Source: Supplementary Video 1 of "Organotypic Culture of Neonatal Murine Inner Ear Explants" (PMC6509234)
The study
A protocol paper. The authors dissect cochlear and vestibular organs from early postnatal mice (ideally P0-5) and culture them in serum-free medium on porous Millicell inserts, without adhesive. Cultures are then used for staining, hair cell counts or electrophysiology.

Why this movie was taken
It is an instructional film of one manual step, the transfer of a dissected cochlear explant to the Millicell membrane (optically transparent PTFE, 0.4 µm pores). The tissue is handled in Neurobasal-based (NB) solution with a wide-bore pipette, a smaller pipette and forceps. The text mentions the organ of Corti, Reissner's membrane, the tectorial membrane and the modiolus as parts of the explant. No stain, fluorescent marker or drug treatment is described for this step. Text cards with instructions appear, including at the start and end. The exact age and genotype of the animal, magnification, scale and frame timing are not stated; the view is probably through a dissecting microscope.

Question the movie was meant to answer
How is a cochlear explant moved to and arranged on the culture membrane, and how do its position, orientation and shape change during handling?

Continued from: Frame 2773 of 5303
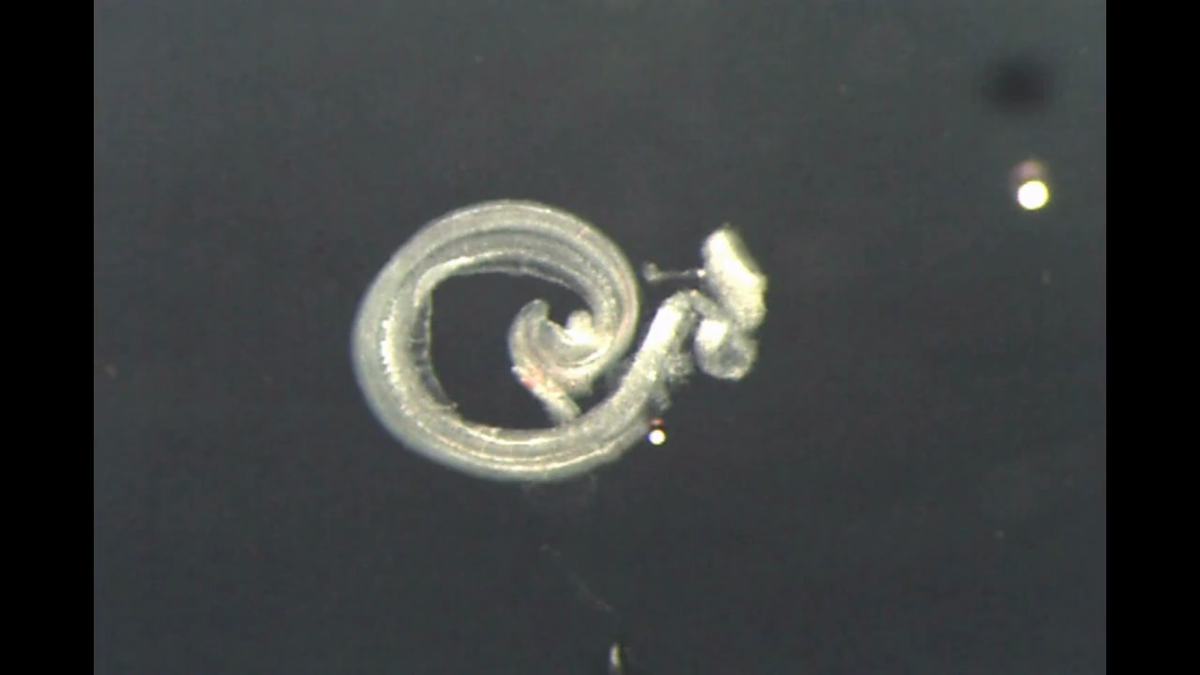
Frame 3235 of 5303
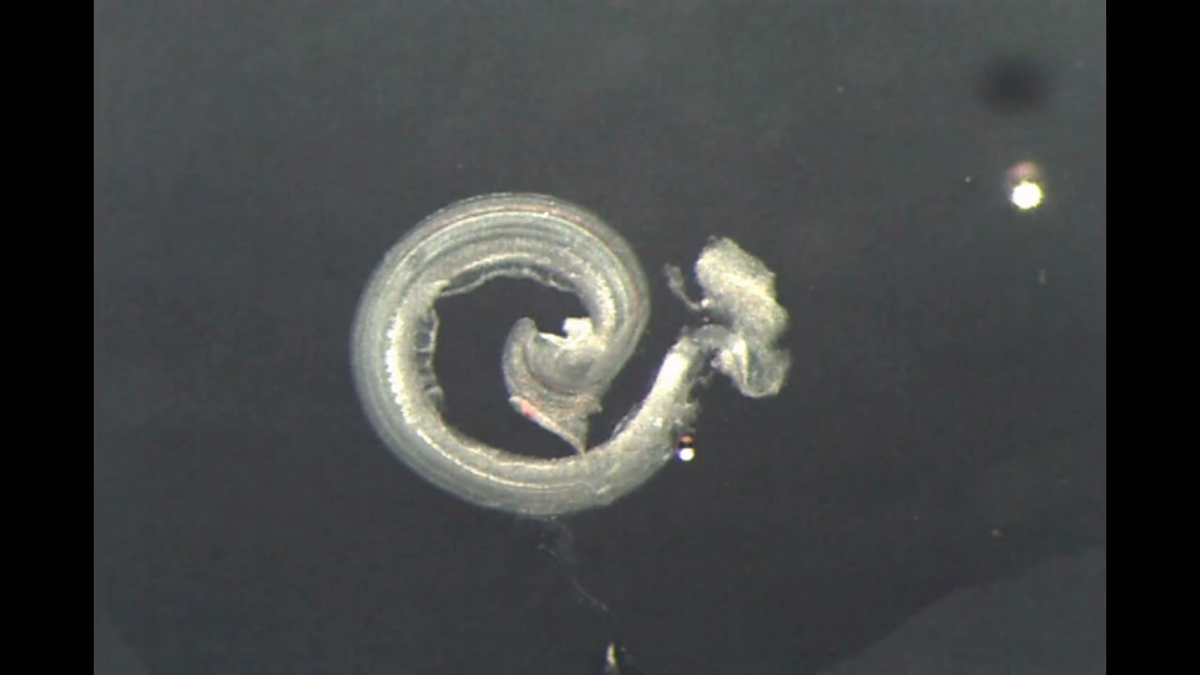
The explant is flattening and spreading on the membrane. It grows by about 15% across the loop and 5% along it, mainly by the outer turn moving outward on one side and the basal lobes spreading, while marks on the membrane stay put, so this is not magnification. Most of the spreading is over before a pipette appears beside the tissue. Soon after the pipette passes, what looks like a fluid margin comes into view nearby, as expected of a shrinking pool, and the tissue then barely changes. Surface tension in a thinning film, pressing the tissue down, remains the likeliest cause, but any withdrawal during the main spreading is out of view, and settling or slow relaxation after the forceps could contribute.

The apical strand opens into a thin triangular sheet whose tip reaches the outer turn, so it is probably membrane or connective tissue rather than a cord. The basal lobes spread and partly thin but remain folded, as I feared. The modiolar threads persist.

This fits capillary contact rather than cell-made adhesion, which remains untested. Lost buoyancy improves contact and oxygen access but makes drying a risk to the exposed epithelium.

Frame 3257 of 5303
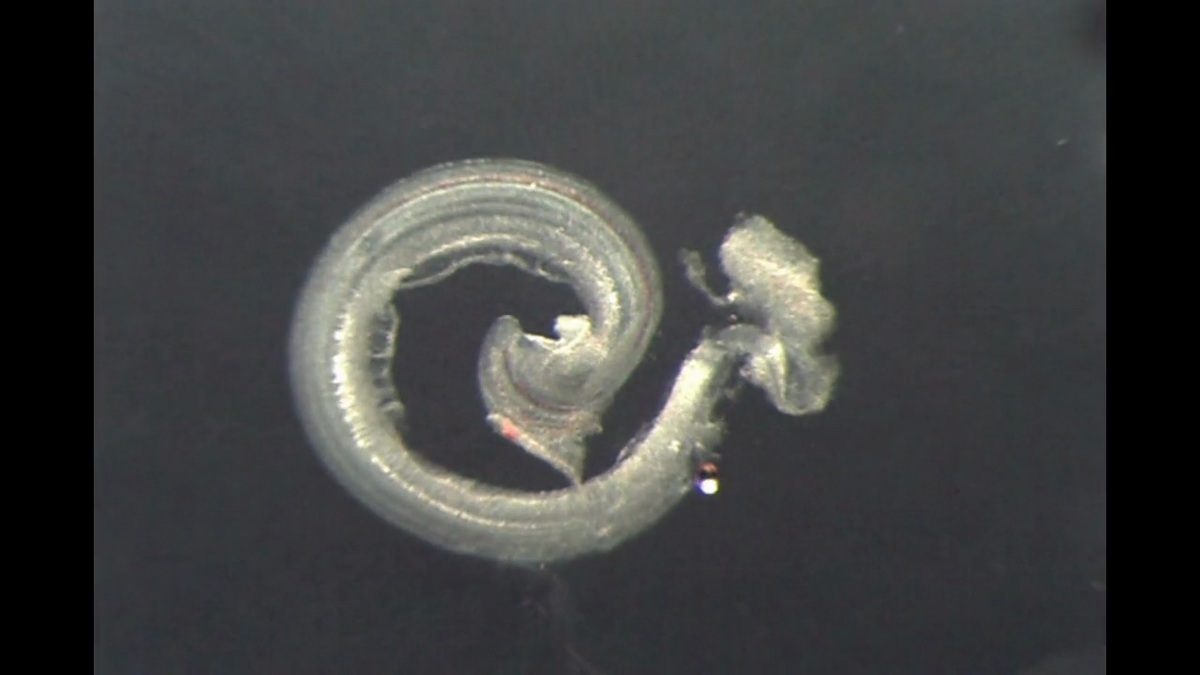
The explant holds its flattened form, with no further spreading. Coil, basal lobes and marks on the membrane all enlarge by about a quarter in every direction, so this is magnification, and the fluid margin leaves view for the same reason. Nor does the elastic coil spring back, as it did when the forceps let go: the apical sheet still just reaches the outer turn and the modiolar threads keep their spacing. It is probably near mechanical balance, held by capillary contact with the membrane, though a relaxed coil at rest would look the same, and cell-made adhesion remains unproven.

The closer view shows a reddish line near the outer margin of the upper turn, probably a vessel with trapped red cells. It could lie in a remnant of the lateral wall or, since it sits slightly inside the edge, be the spiral vessel beneath the basilar membrane. Short radial marks line the bright inner band, perhaps limbus ridges or radial nerve bundles. The strips stay parallel without a visible tear, but hair cells remain unresolved.

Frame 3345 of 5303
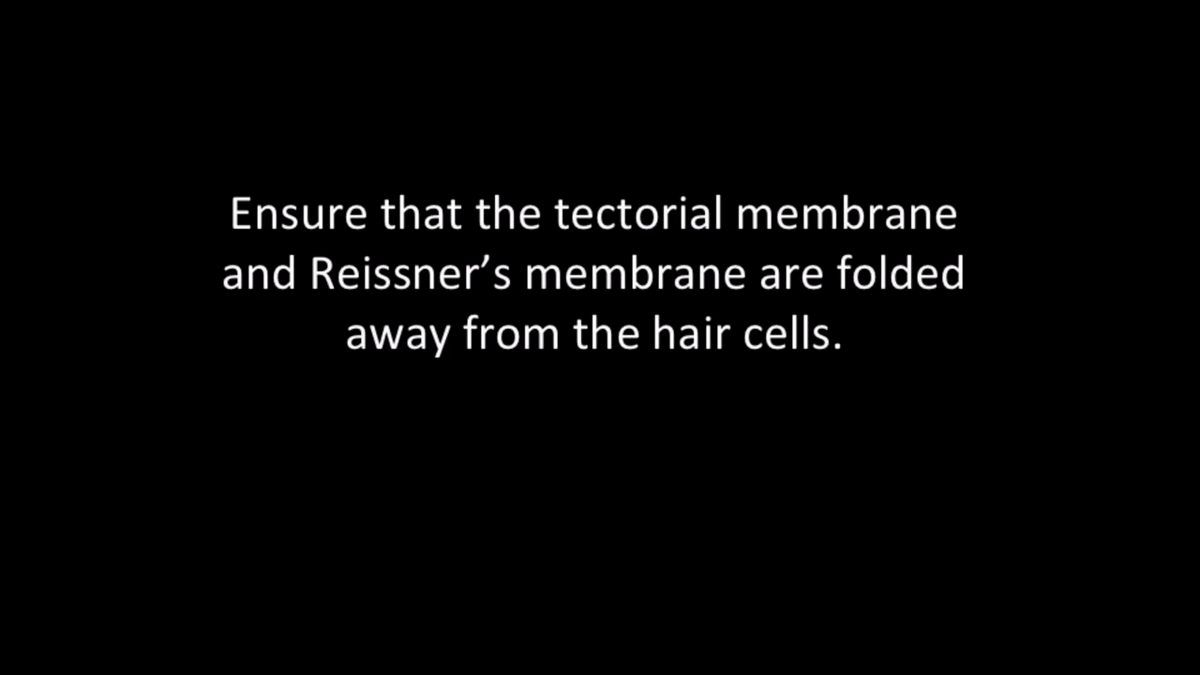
The explant stays in its flattened form. Coil, basal lobes and the space between turns all enlarge together, so magnification explains the apparent growth, and the elastic coil still does not spring back. The modiolar threads now look like a small ladder, with rungs joining the ribbon to a fine strand along its edge. A dark reddish line curving with the apical turn is probably another blood-filled vessel. As focus shifts, the radial marks give way to granular texture, so my limbus ridge or nerve bundle reading is weaker; they may have been surface glare.

The card adds that retained membranes should not cover the hair cells. The tectorial membrane, an acellular gel anchored to the limbus, and Reissner's membrane, a thin two-layered sheet, could be pressed onto the bundles as fluid thins. Folding them aside probably protects the bundles and opens access for medium, stains and electrodes. No folding is shown yet; the apical sheet might be such a membrane.

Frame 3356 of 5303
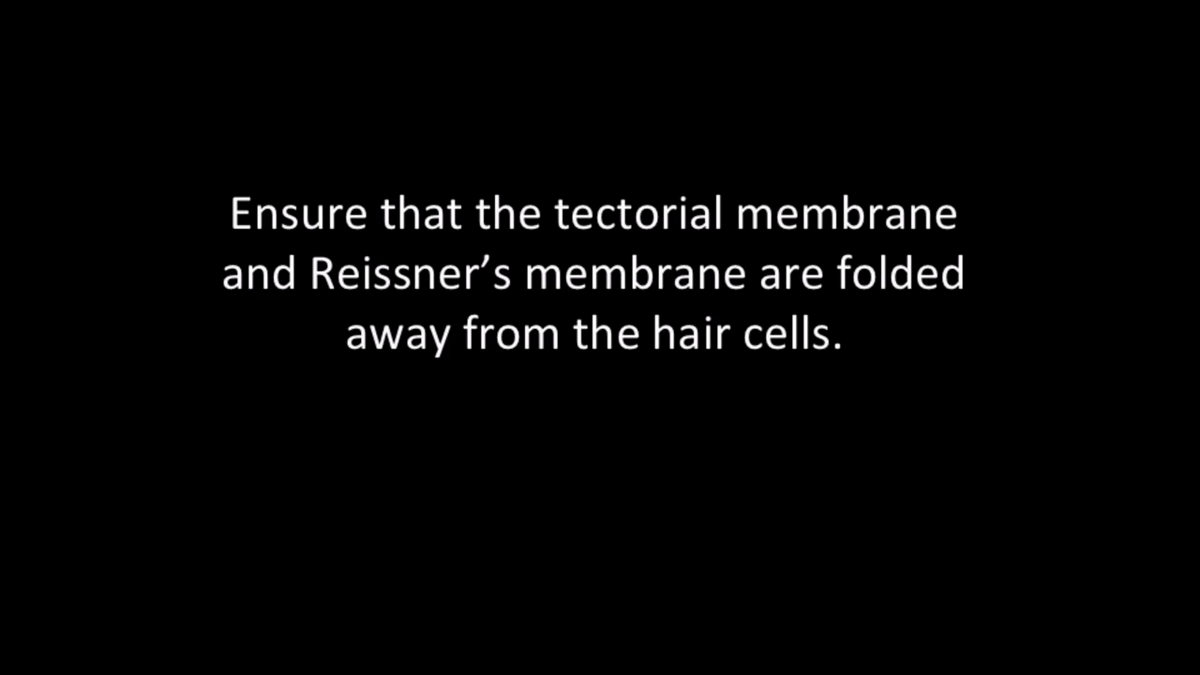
The explant is out of view behind the unchanged instruction card, so this interval shows nothing new about its shape, its attachment or whether either membrane has been moved.

The instruction does fit the earlier one to keep these membranes uppermost: they mark the face that carries the hair bundles, but must then be cleared from it. When tissue returns, a thin flap shifting toward the modiolar or outer edge while the banded ribbon stays put would support successful folding. If the whole ribbon moved with the flap, its hold on the culture membrane would look weak. The tectorial membrane is attached along the limbus, on the modiolar side, so it would be expected to hinge there, whereas Reissner's membrane spans from limbus to lateral wall and could hinge at either edge once cut. Neither has yet been identified with confidence, and the apical sheet remains only a candidate.

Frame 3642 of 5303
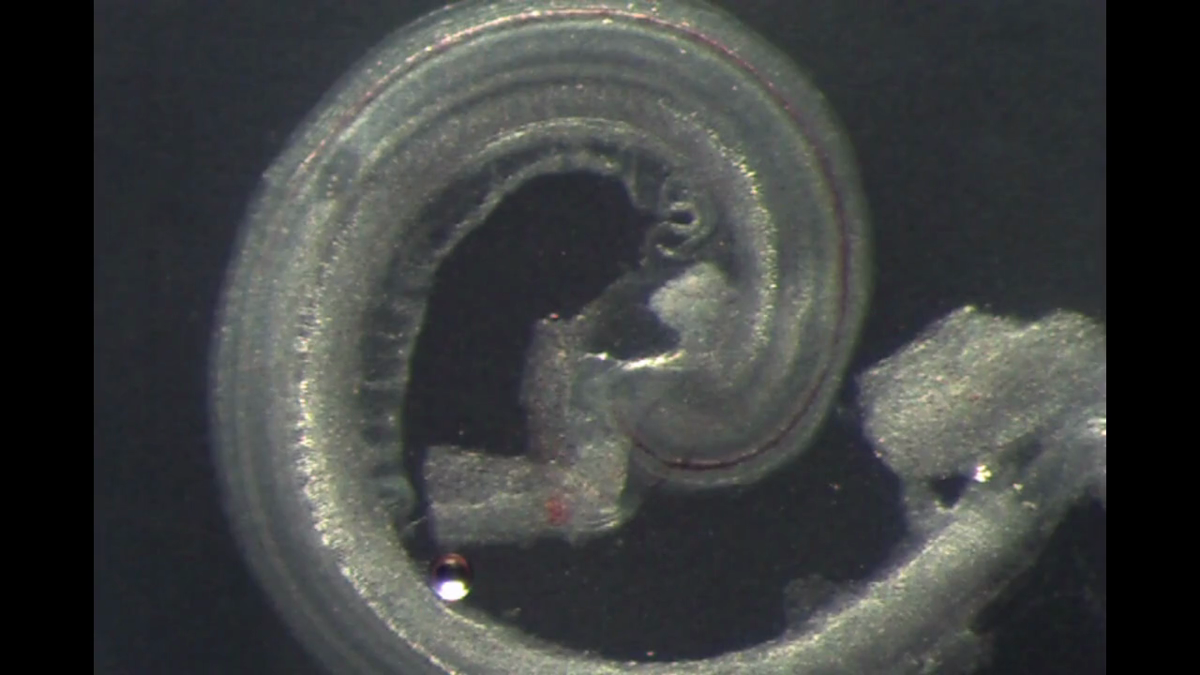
The explant returns with its ribbon still flat and continuous but its loose parts rearranged, so it was handled out of view during the card. At the same magnification, the basal flap that had stood clear now lies close beside the apical turn, the apical sheet has become a bent strip reaching toward the outer turn, and the loop is taller and narrower. The tissue can therefore still be slid over the membrane, which again argues against firm adhesion.

The retained membranes may lie clear of the sensory strip, although no folding was shown and the hair cells remain unresolved. Along the modiolar edge, the ladder of threads follows much of the inner turn and leads toward a slack, looped strand near the apex. A thin sheet folded inward would wrinkle into such rungs and loops, so this could be Reissner's or tectorial membrane displaced from the epithelium; cut radial nerve bundles could also make the rungs, but explain the loops less well.

The apical strip is thick and granular with a blood-red patch, more like connective or lateral-wall tissue than the membrane I suggested. The red line runs just inside the outer margin into the apical hook, so my two vessels are probably one. The basal flap remains folded, leaving a small gap beside the ribbon.

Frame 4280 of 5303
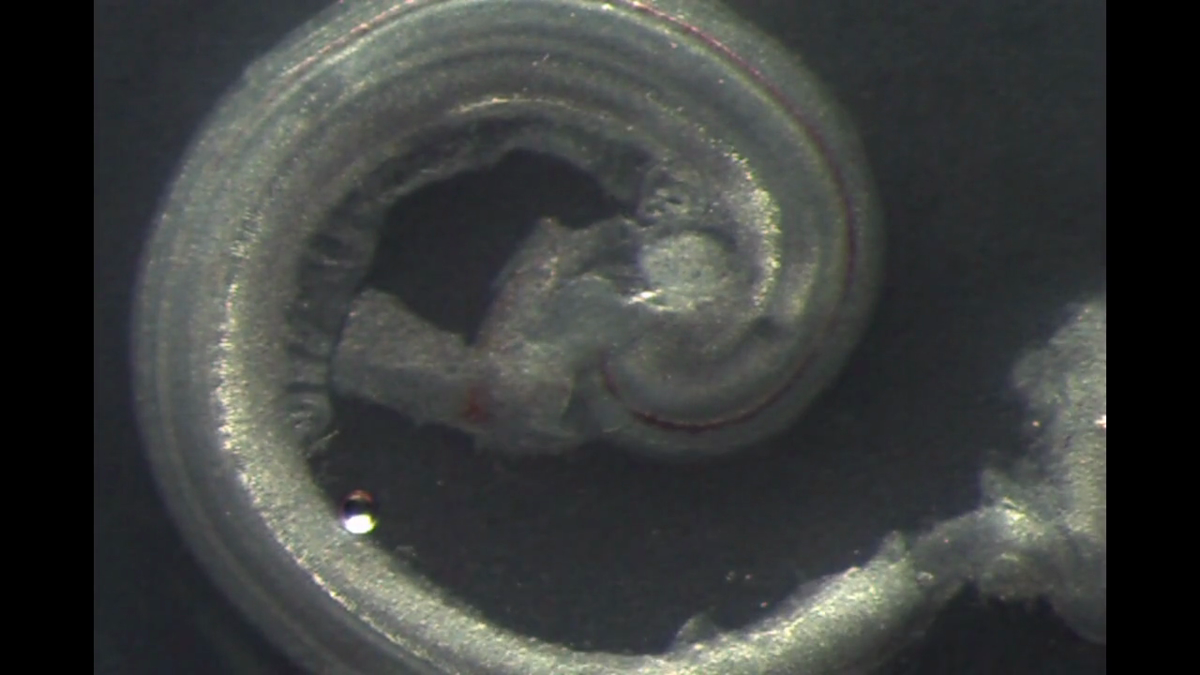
The explant is being opened and its loose flaps rearranged, while its banded sensory ribbon stays continuous. Forceps inside the loop push the outer turn away from the apical turn into a sharp corner. As they move on, the corner rounds out and roughly a third of the displacement is given back, but the rest stays and the loop remains wider. The coil therefore keeps some elasticity after flattening, while capillary contact or friction probably holds most of the new shape and still lets tissue slide.

The ladder along the modiolar edge has become a broader, irregularly wrinkled sheet, and the looped strand beside the apex more compact. This supports displaced membrane over cut nerve bundles. Widening toward the modiolus fits a flap hinged at the limbus, as in the tectorial membrane, but Reissner's membrane remains possible.

The forceps stretch the blood-marked apical strip, drag the apical turn inward and lay it back, and leave the strip near the outer turn. The basal flap then swings outward on a narrow, ragged neck; it had not been pressed down permanently, as I feared, although it remains crumpled. Last, the forceps press along the inner band of the apical turn and leave it locally disturbed, perhaps clearing membrane, though none is seen to come away. Whether the hair cells escaped damage is unresolved.

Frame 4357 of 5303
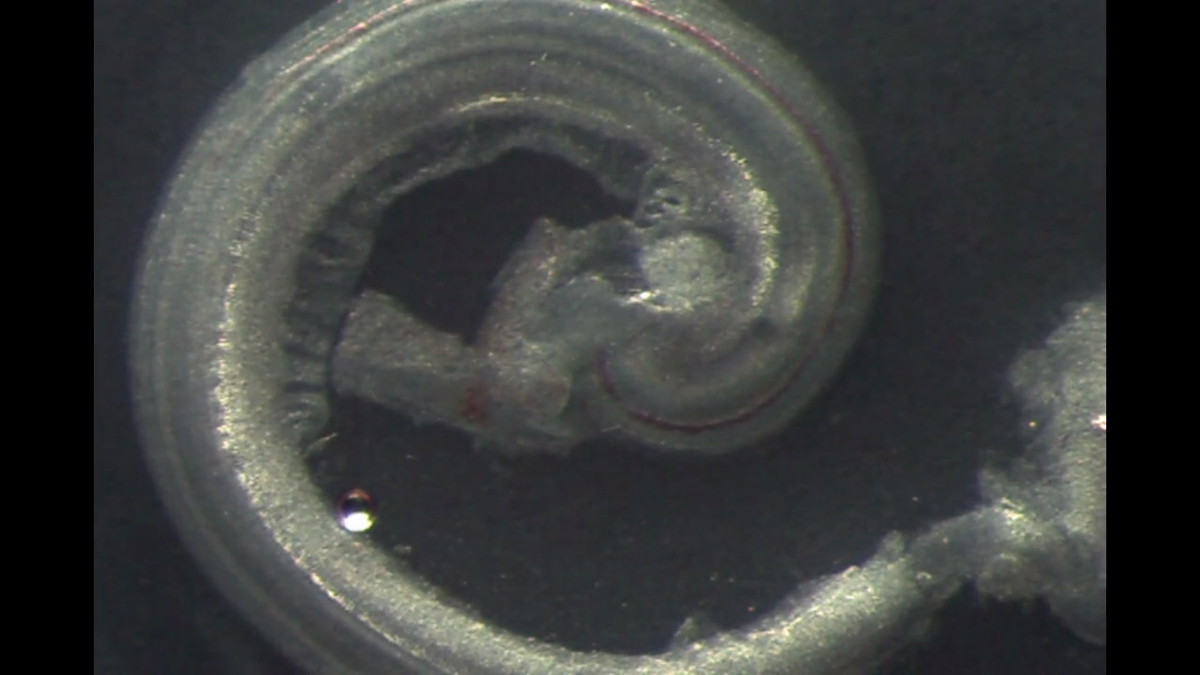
The explant holds its new arrangement with no instrument in view. The opened loop, the basal flap and the blood-marked apical strip all keep their places, and only a very slight drift of the whole view remains. Nothing is being stretched here, so this is a test of slow creep rather than of quick recoil, and none is seen, even at the narrow basal neck. A thin film of fluid pressing the tissue onto the membrane, strongly enough to balance its remaining elasticity, would explain this. But in deeper medium the coil also rested in whatever opened shape the forceps left it, so a changed resting shape or permanent yielding of the stretched parts would do as well. Cell-made adhesion is still not shown.

A small bead, probably an air bubble, stays beside the modiolar edge, which suggests that little fluid is flowing. The end of the apical strip lies against or very near the wrinkled sheet along that edge, so these loose tissues remain close together. Neither visibly overlies the banded sensory strip, although a transparent membrane on it would not show. Hair cells are still unresolved.

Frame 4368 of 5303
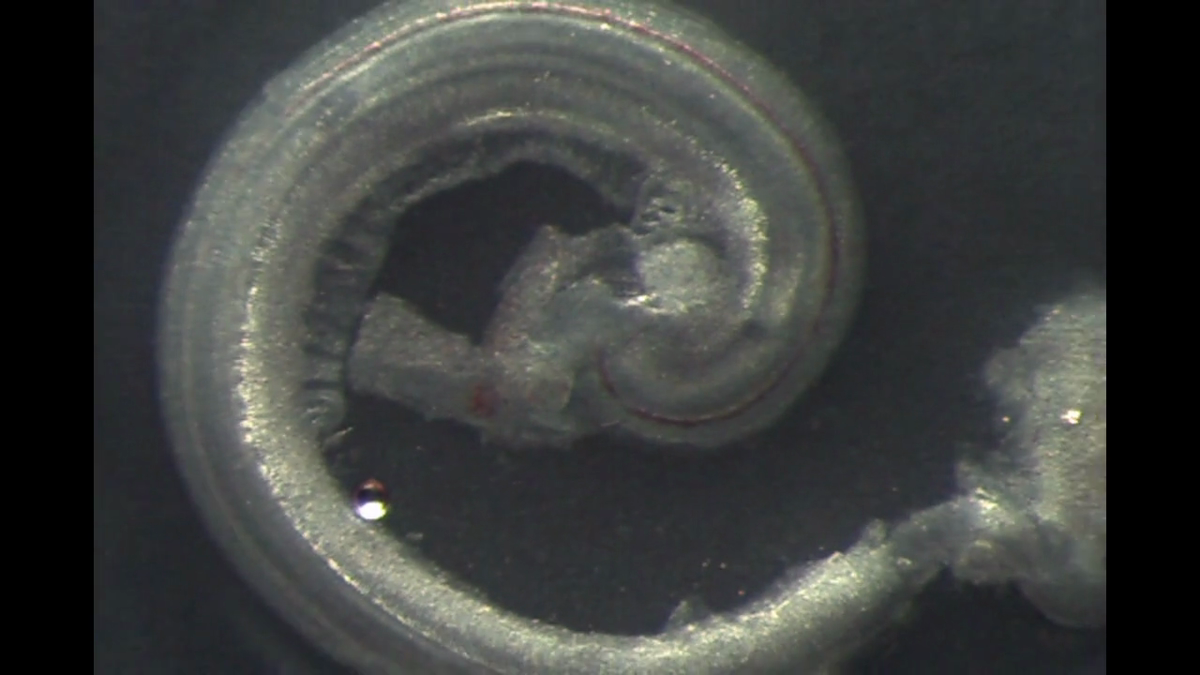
The explant does not change shape. The outer turn, apical coil, basal flap and bubble all draw together by about a twentieth in every direction, so the view is being zoomed out and the elastic coil is not tightening. A real recoil would have closed the loop around the apex or pulled the basal flap back along its narrow neck, and neither happens. The balance between the coil's elasticity and its hold on the membrane, probably still capillary, therefore persists, although this short interval adds little to the case for it and says nothing about cell-made adhesion.

A thin dark line separates the end of the blood-marked apical strip from the wrinkled modiolar sheet, so these loose tissues probably lie edge to edge without overlapping. The sheet keeps its rungs and rounded fold and stays on the modiolar side of the sensory strip, so it has not slid back over the epithelium.

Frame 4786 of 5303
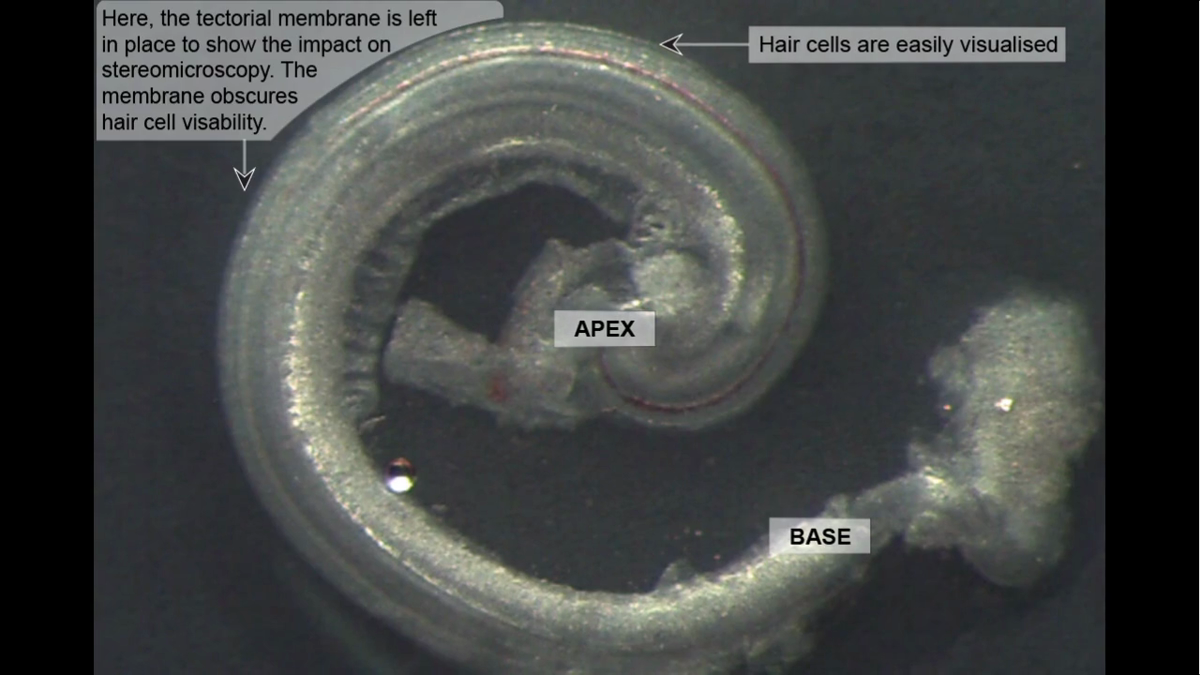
The explant holds its shape after a further zoom out; its turns, basal flap and bubble keep their relative positions. The labels confirm my apex and base, and reveal a local difference in the epithelium's cover: the tectorial membrane remains over the outer turn marked by the text card, while hair cells are reported visible along the upper turn, presumably where it was removed. This gel of collagen and tectorins probably scatters light above the cells, and would also hinder electrode access.

The hair cell arrow points to the outer band, close to the red line, which runs a little inside the outer edge. That favours the spiral vessel beneath the basilar membrane, under the organ of Corti, over a vessel in a lateral-wall remnant, though neither is proved. The line fades toward the covered region, consistent with obscuring gel or simply less trapped blood. Because some tectorial membrane is still in its normal place, the wrinkled modiolar sheet is now less certainly tectorial. Individual hair cells remain unresolved here, so their survival cannot be judged.

